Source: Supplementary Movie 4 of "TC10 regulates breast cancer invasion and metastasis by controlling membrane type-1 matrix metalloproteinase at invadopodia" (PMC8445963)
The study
The authors ask whether TC10, a relative of Cdc42, has a role at invadopodia, the actin-rich protrusions with which cancer cells degrade extracellular matrix. They built a FRET biosensor that reports TC10 activity in living cells.

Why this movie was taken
It is the control condition (control siRNA) for live biosensor imaging; a companion movie uses siRNA against p190RhoGAP, a GTPase-activating protein. The cells are most likely MTLn3 rat mammary adenocarcinoma cells on gelatin-coated glass (the movie's own description does not name the line). Left, greyscale: miRFP703-cortactin, the marker of the invadopodium core. Right, pseudocolour: TC10 biosensor ratio (FRET/mCerulean), colour bar 1.0 (black/purple) to 1.12 (red), higher meaning more active TC10; black outside the coloured area has no ratio data. Panel identities are inferred from the description and colour bar. Widefield epifluorescence, 60x, one image every 10 s, played at 5 frames per second; clock in min:s, 00:00 to 10:03. Scale bar 1 µm.

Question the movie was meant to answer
How is TC10 activity distributed in and around the cortactin-marked core, and does it change over time?

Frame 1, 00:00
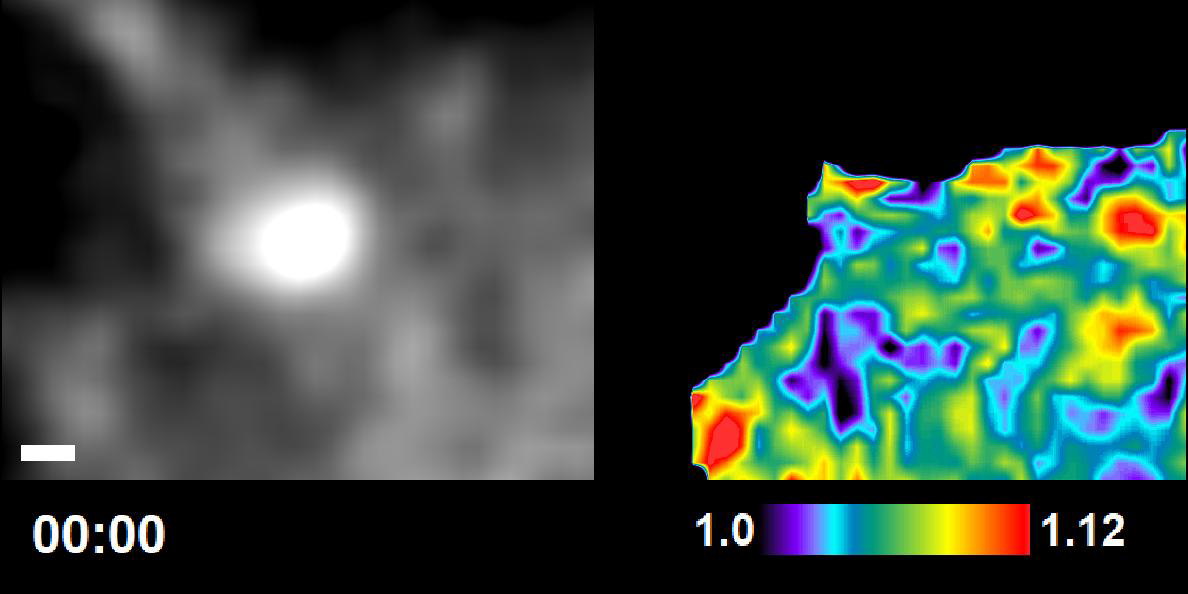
An invadopodium is a protrusion on the underside of a cancer cell, built on a core of branched actin that Arp2/3, N-WASP and cortactin assemble and stabilise. In other work, the core pushes against the matrix while vesicles deliver proteases such as MT1-MMP to the surrounding membrane. TC10 could plausibly serve either job, because relatives such as Cdc42 activate N-WASP and TC10 itself is known to promote exocytosis in other cells. TC10 is active when GTP-bound; GAPs such as p190RhoGAP speed GTP hydrolysis and switch Rho-family proteins off. This control cell should keep its normal p190RhoGAP, so it gives the baseline for TC10 activity at the core.

The cell already has an assembled invadopodium: cortactin is concentrated in one compact core roughly 2 µm across, far above the weaker, diffuse cortactin around it. TC10 activity is patchy and does not mirror cortactin. If the two panels are aligned, the core has a middling ratio with a small low patch at its flank, while the most active patches lie micrometres away, some along the edge of the measured area. The whole scale spans only 12%, and edge ratios are error-prone, so single patches could be noise. Only persistence or repeated change at the core would reveal regulation there.

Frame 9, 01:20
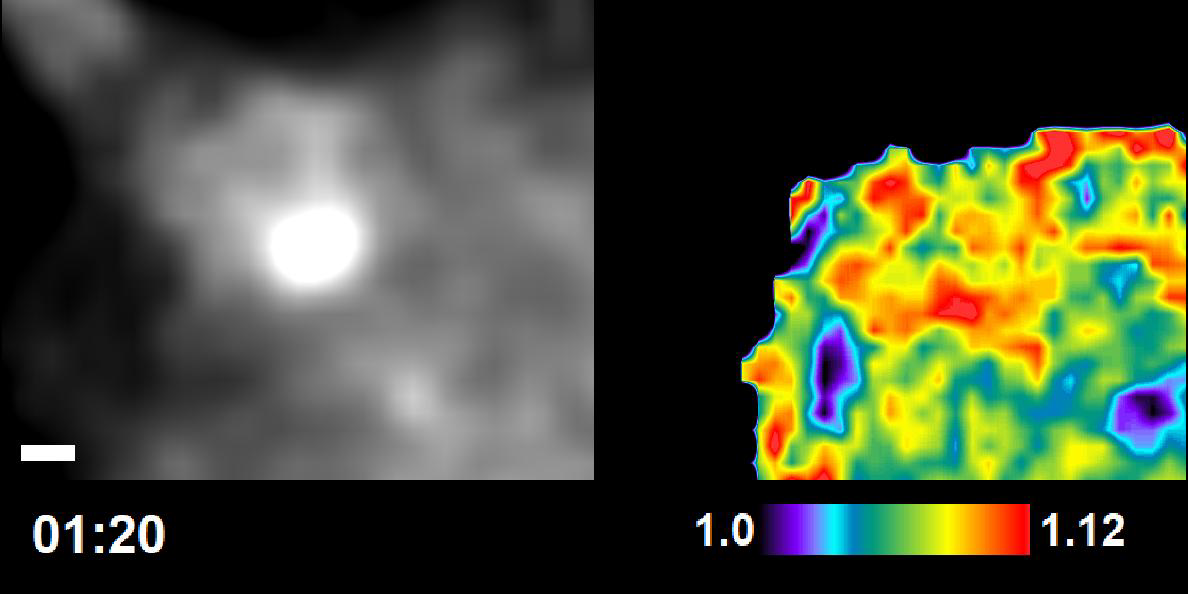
The invadopodium stays assembled while its actin scaffold is remodelled. Cortactin remains concentrated in one core that stretches around 00:40 to 00:50 and then becomes compact again. By 01:00 a weaker cortactin extension reaches from it toward the nearby edge of the measured area, fading by 01:20. This probably reflects branched actin turning over or being rearranged beside the core, though focus shifts in widefield could contribute.

TC10 activity first rises across the whole cell: the average ratio steps from about 1.05 to 1.07 between the first two images and then holds, so this gain is not specific to the invadopodium. Around the core the rise is uneven. The inward flank is already raised at 00:10 and stays near 1.08 to 1.09 throughout, although its patches change shape, while the core itself stays at or below the cell average until about 01:00, dipping at 00:40. Only at 01:10 to 01:20 does it climb above it. TC10 is thus active beside the scaffold before it is active over it. That could reflect GTP loading in the adjacent membrane, but other places a few micrometres from the edge are similarly raised, and low zones recur a few micrometres away.

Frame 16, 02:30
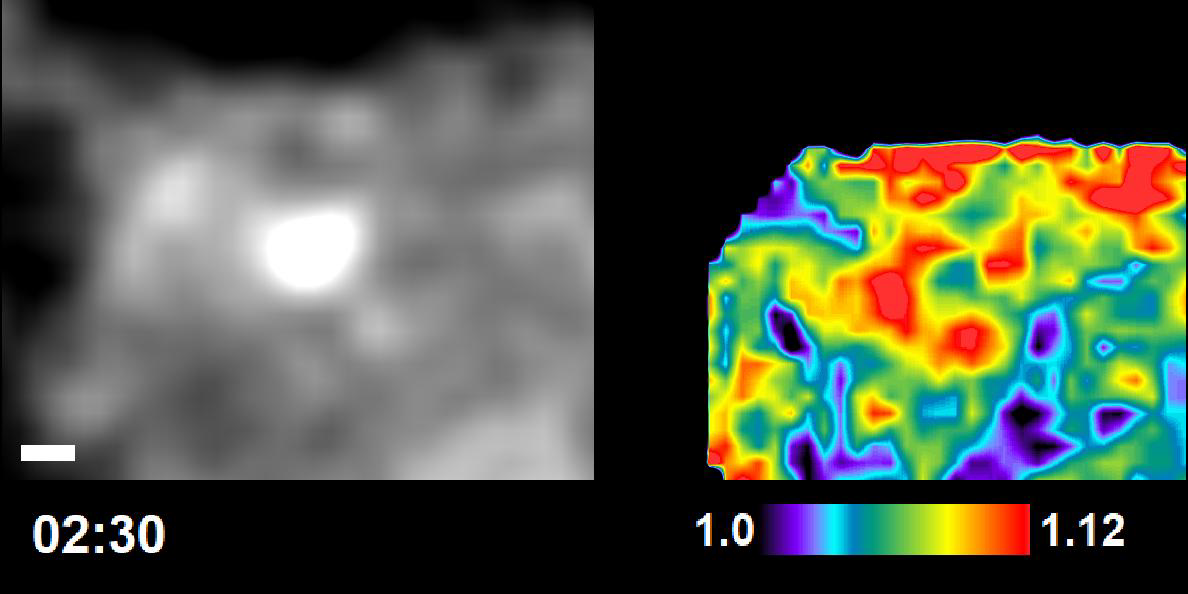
The invadopodium keeps its core while branched actin probably surges and recedes beside it. Cortactin gathers next to the core from 01:40, forms a broad mass continuous with it from 01:50 to 02:21, then separates and weakens by 02:30; a smaller spot on the opposite side also appears and fades. This could be ruffling or short-lived actin assembly at the membrane above or around a longer-lived core, which widefield cannot separate by depth.

TC10 activity now stays high over the core itself. Apart from a dip at 01:50, the ratio there holds at about 1.08 to 1.10 in every image, while the cell average is 1.06 to 1.07; the raised area also spills about 1 µm to the inward side. Activity does not follow the cortactin surge: where the new mass lies inside the measured area the ratio is mostly middling, so cortactin accumulation alone does not predict active TC10. A rise lasting about a minute is better evidence of GTP-bound TC10 accumulating here than single patches are. It is still not unique to the core, because several other places near the margin stay as high for as long.

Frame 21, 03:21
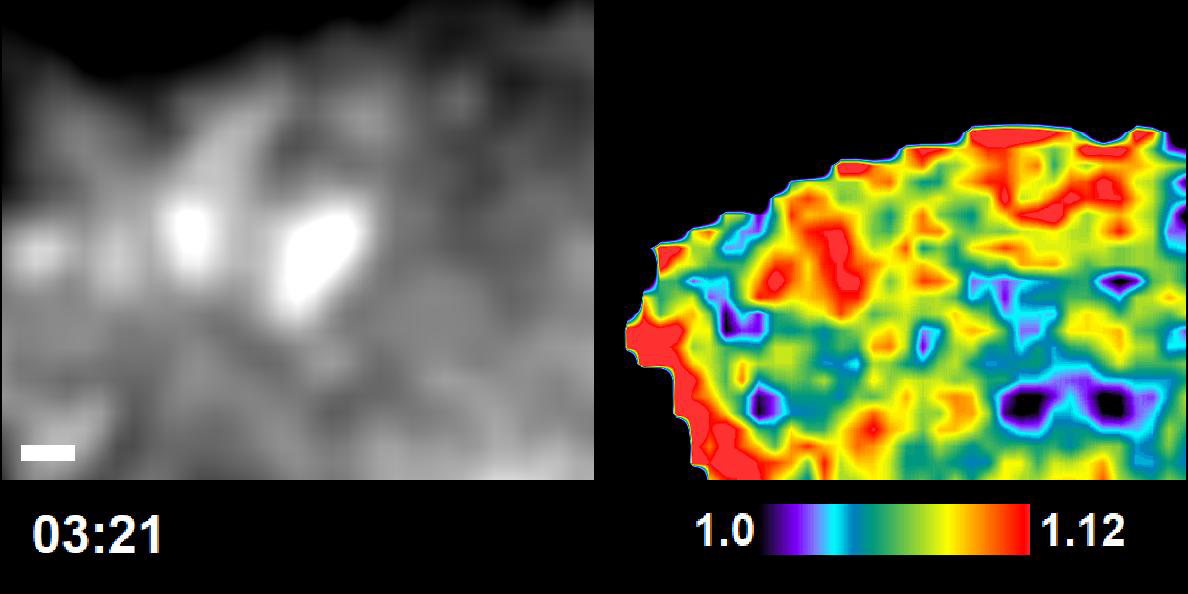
The cell appears to be building a second cortactin focus beside the invadopodium. Cortactin gathers again after 02:30, bridges to the core at 02:51, then separates by 03:01 and condenses into a compact, bright focus about 2.4 µm from the core by 03:11 to 03:21. Its tightening fits a new invadopodium precursor, as cortactin and N-WASP cluster before matrix degradation in other work, but a ruffle or fragment of the first core would look similar. The original core persists, elongating by 03:21.

TC10 activity stays high over the core until 03:01, then drops there at 03:11, so the raised period ends after about 100 s, while the core is still intact. At 03:21 the core is moderately raised again, and a larger patch lies between the two foci, reaching the newer one. Its rise follows condensation, so TC10 activation probably did not start it. The measured area is expanding along the lateral edge, which fits cell spreading, and a high-ratio band persists there, possibly from local activation or from the error-prone ratio in thin, moving margin.

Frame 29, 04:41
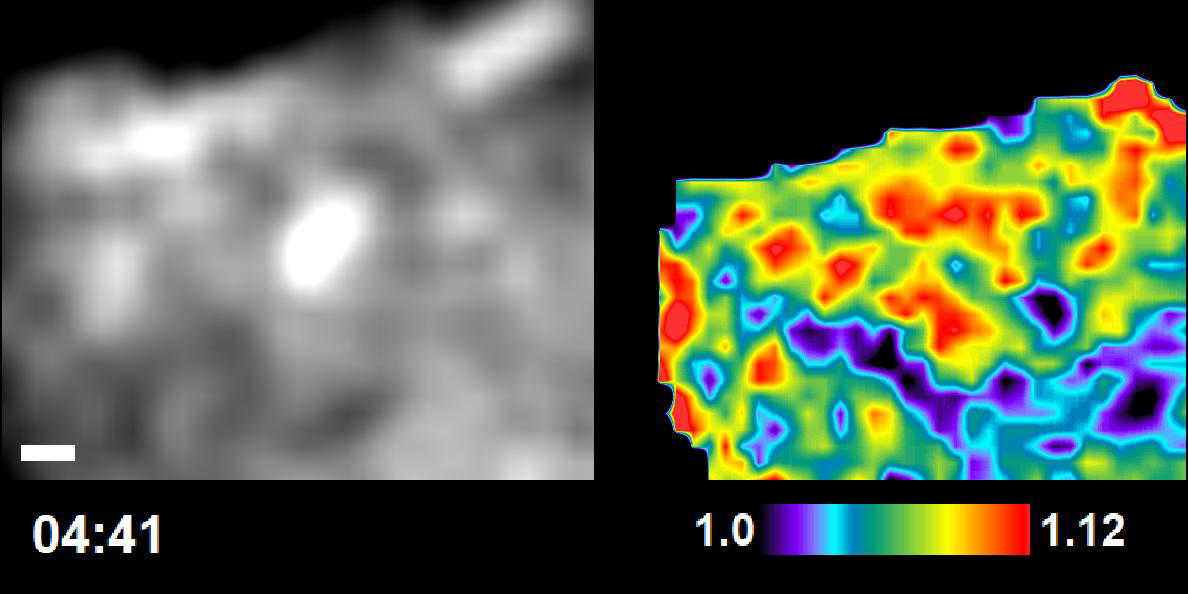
The second cortactin focus proves unstable, while the original core persists. It dims to haze at 03:31, but cortactin gathers at almost the same site again by 03:41 and forms a bright, broader mass, still nearly 3 µm from the core, through 04:11. By 04:21 that mass too has gone. Counting the brief gap, the site was active for a little over a minute, so a failed precursor and a recurrent ruffle both remain possible. By 04:31 to 04:41 cortactin concentrates in spots and ridges along the cell's free margin, probably branched actin driving ruffling there. The core stays bright, changing only in elongation, so its actin seems stabilised against this nearby turnover.

TC10 activity at the core changes while the core does not. It eases from slightly raised at 03:31 to middling by 03:51, then a large high patch covers the core and its inward side at 04:11. By 04:21 to 04:31 the core is middling to low with a deep low patch at its flank, and at 04:41 raised activity covers it again. The ratio also dips across much of the cell at 04:31, and equally large jumps occur elsewhere, so this is not clearly local GTPase cycling. Low activity broadens into a band inward of the core.

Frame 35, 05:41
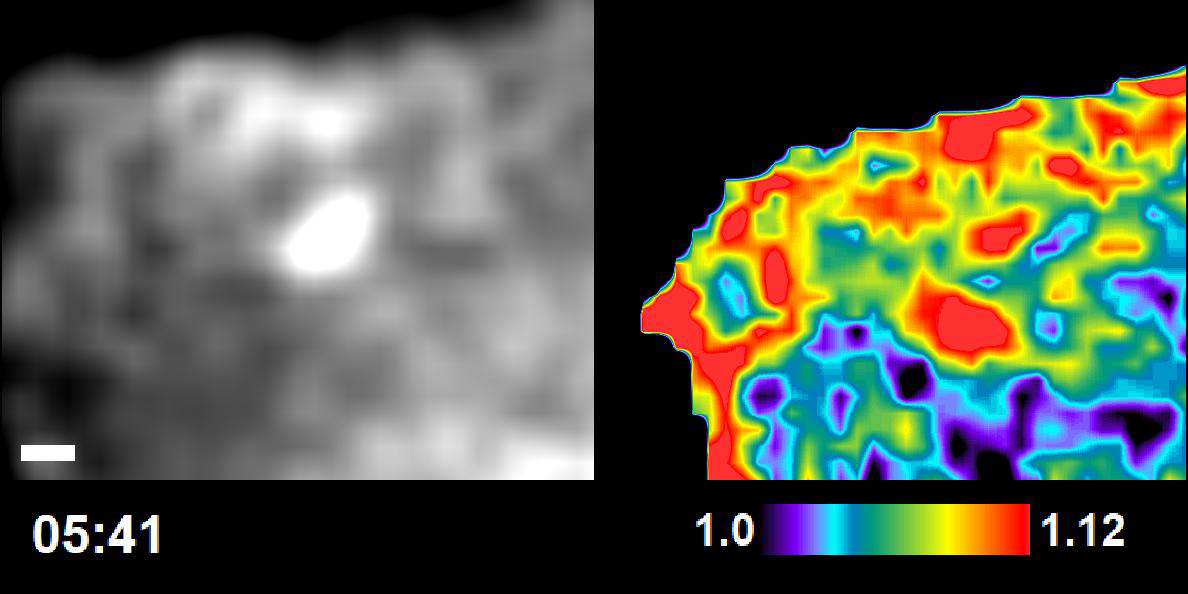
The invadopodium core holds steady while the actin network at the cell margin keeps reorganising. Cortactin stays packed in one core, which alternates between rounder and more elongated. The marginal ridges of 04:41 break up, and a spot about 2.2 µm from the core at 05:31 joins a broader cortactin mass by 05:41. This spot lies directly between the core and the free margin, well round from the earlier focus, so it is a new accumulation and not the old one returning. Its quick merging into a wider mass fits ruffling better than a second invadopodium.

TC10 activity remains somewhat higher on the core's inward side than on its marginward side. The core is middling at 04:51, and raised patches lie on or inward of it from 05:01. A strong one overlaps the core at 05:31, and at 05:41 a larger one abuts its inward flank. GTP loading in the adjacent membrane would explain a recurring side, but single patches rarely keep their shape from one image to the next. Farther inward, low activity is becoming more extensive, so the raised flank now adjoins a growing low zone. Ratios also rise toward the margin at 05:41, including a cortactin-poor lateral edge where ratios are least reliable.

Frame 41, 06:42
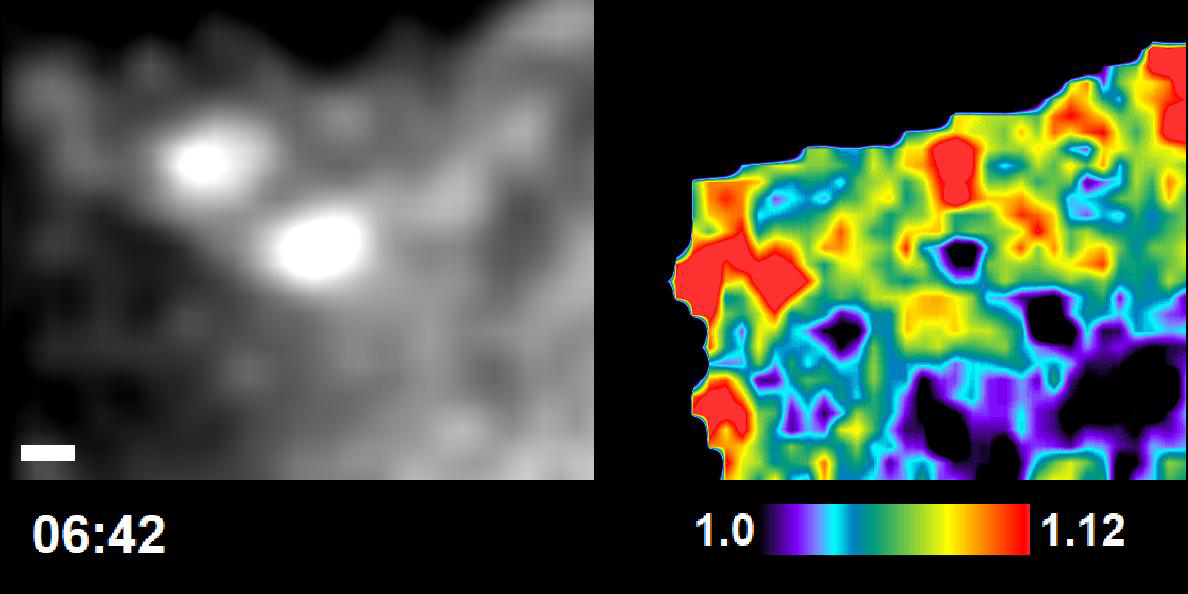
The cell again gathers marginal cortactin into a second compact focus, while the original core stays intact. The broad cortactin mass becomes an arc along the margin by 05:52 to 06:01, breaks into two spots by 06:11, and leaves one spot that tightens to 06:42 as the cortactin around it fades. It now sits just under 3 µm from the core, in nearly the same sector as the focus of 03:11 to 04:11. This reopens the precursor idea, although a collapsing ruffle could also condense this way; lasting survival would favour a precursor. The focus lies at the edge of the ratio data, so its TC10 activity cannot be judged reliably.

TC10 activity at the original core remains transient. The inward patch shrinks by 05:52 and is gone at 06:01, when low activity borders that side. A small patch returns inward at 06:22, and another overlaps the core at 06:32. By 06:42 the core is middling with a low patch at its flank. A slower change runs beneath this flicker: low-activity cytoplasm inward of the core spreads until it covers about a third of the measured cell, while the margin stays raised. The inward bias is therefore weakening. Fewer GTP-loaded molecules in the interior would explain this, but so could thickness and signal errors in a widefield ratio.

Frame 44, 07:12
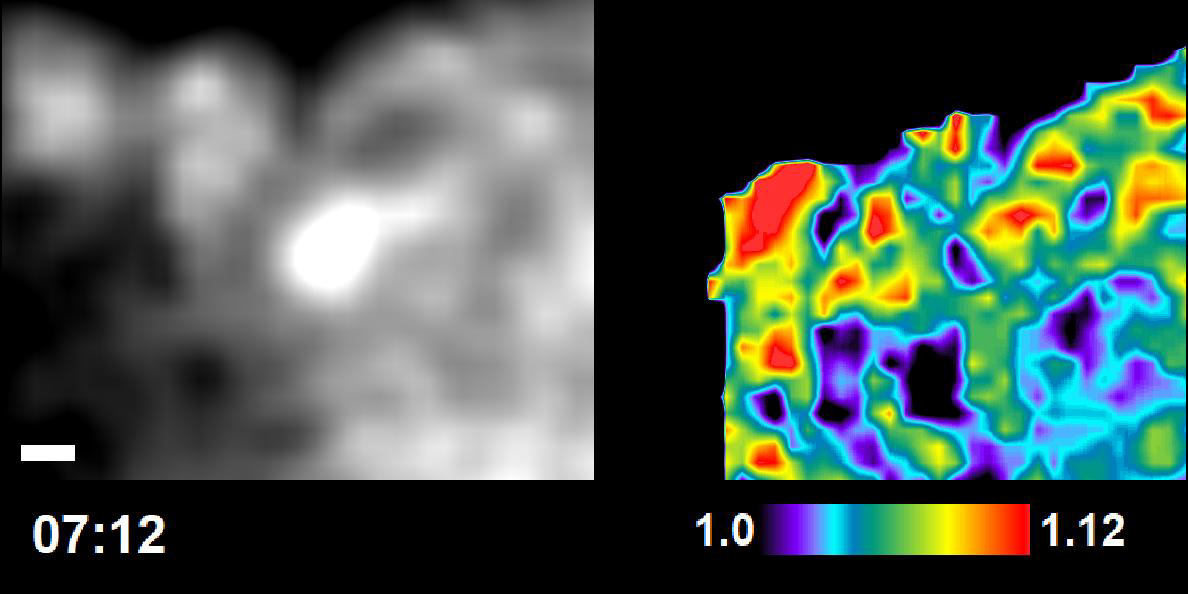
The second cortactin focus did not mature, while the original core survived. The focus dimmed to a streak within 10 s, spread into haze by 07:02, and by 07:12 was a weak column running up a lobe of the cell margin. That short life again favours a ruffle over an invadopodium precursor. The margin now forms rounded lobes with a cleft between them, and cortactin curves around a weaker patch, probably branched actin reorganising into ruffles. The core stays bright but extends a cortactin arm sideways from 07:02, perhaps new actin assembly at its edge or an overlapping ruffle.

TC10 activity falls across the cell at 06:52, from an average ratio near 1.05 to 1.04, with low zones covering over 40% of the measured area, and then partly recovers at 07:02. The core falls with it and stays at about 1.05, so it no longer stands out from the cytoplasm. A small low patch lies on or beside the same core flank, near where the arm emerges, in every image from 06:42 to 07:12. This could mark GAP action, but several other places in the cell stay low through the same four images, so persistence for 30 s is not special to the invadopodium.

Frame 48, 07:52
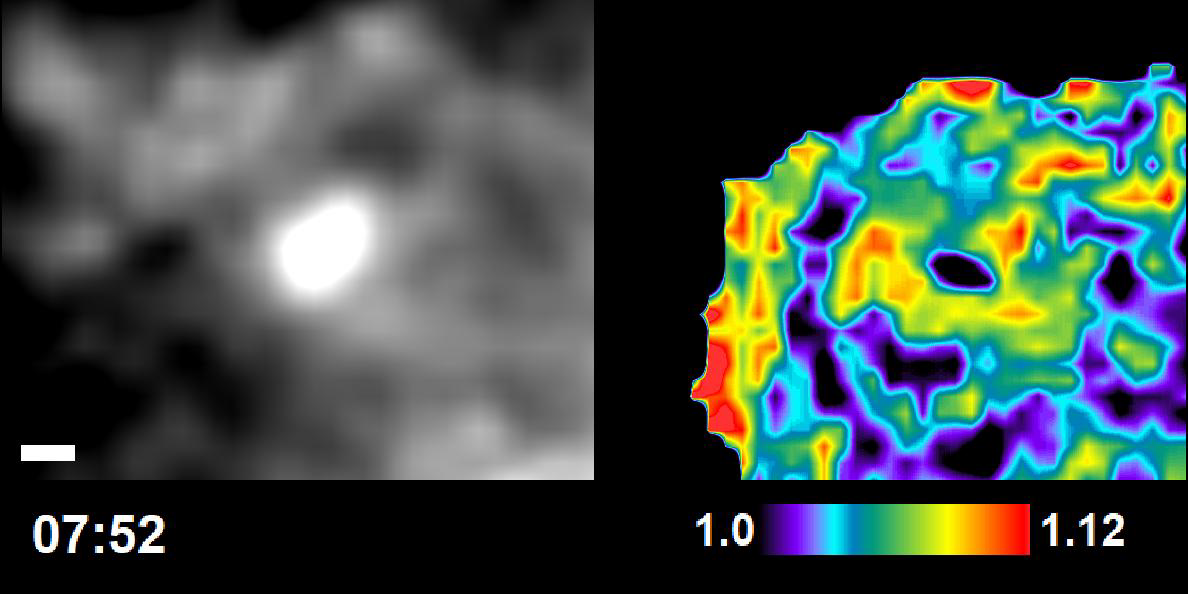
The invadopodium sheds its side arm while its core stays assembled. The cortactin arm first condenses into a bright knob beside the core at 07:32, then detaches as a weak separate spot by 07:42 and is gone by 07:52, leaving a compact core. This suits a brief actin patch or overlapping ruffle better than lasting growth of the core. Along the margin, the cleft between the lobes fills by 07:22, and the cortactin there breaks into scattered spots and haze, so ruffling actin probably keeps turning over.

TC10 activity dips across the cell a second time at 07:22, to an average ratio near 1.04, and the core and its flanks dip with it. This is shared change, not local regulation. At 07:32 the cell recovers and a strong patch covers the core's inward edge, with low activity on its marginward side. The low patch is back at its former flank by 07:42, and at 07:52 it is sharp, with raised activity on both sides of the core and inward. Its return to one place hints at local inactivation, perhaps by a GAP, but low patches are now common throughout the interior, so chance could produce it.

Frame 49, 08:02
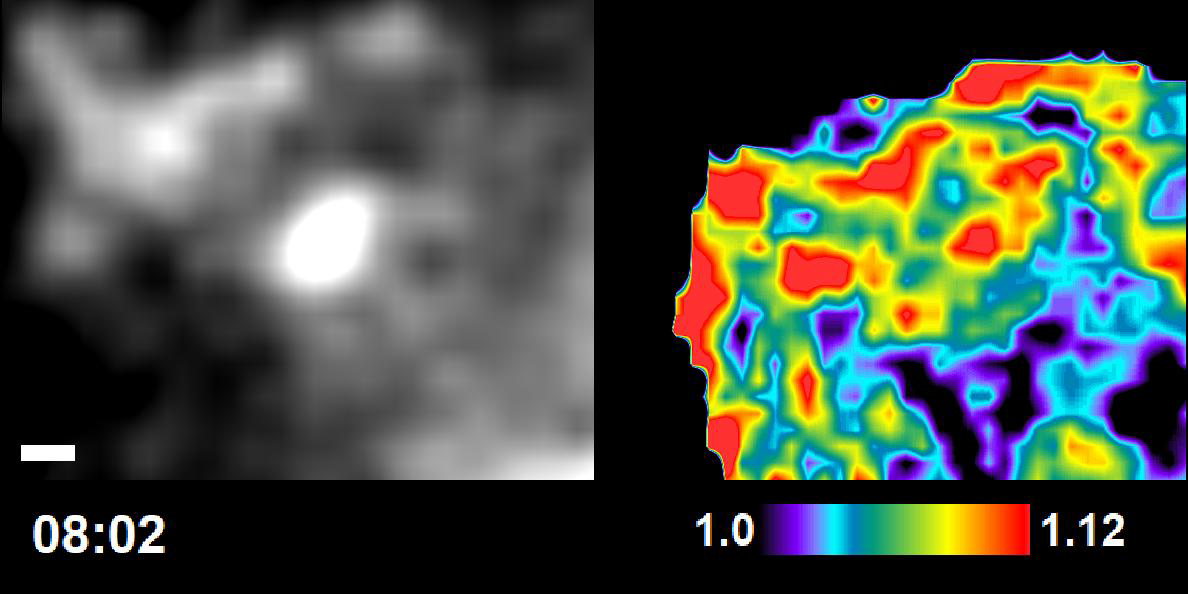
The cell pulls its scattered marginal cortactin into a branched network, while the invadopodium core keeps its compact form. Within 10 s, spots and haze along the margin have become a bright node about 3.5 µm from the core, with ridges running out from it. This probably reflects actin assembling or converging in a ruffle. Given the short-lived foci before it, one image does not make it an invadopodium precursor.

TC10 activity beside the core reverses quickly: at the flank where the sharp low patch lay, the ratio climbs from about 1.00 to 1.09, and a strong patch now lies just over 1 µm from the core on that side, while the core itself is middling. Any GAP-driven inactivation there is therefore brief. Activity also rises across much of the marginward region, including a patch about 2 µm from the core that was partly low in the previous image and where cortactin is weak, so neither the gain nor its speed is core-specific. The low zone farther inward persists. The measured edge has moved outward slightly, perhaps by protrusion, making the high values beside the new node especially uncertain.

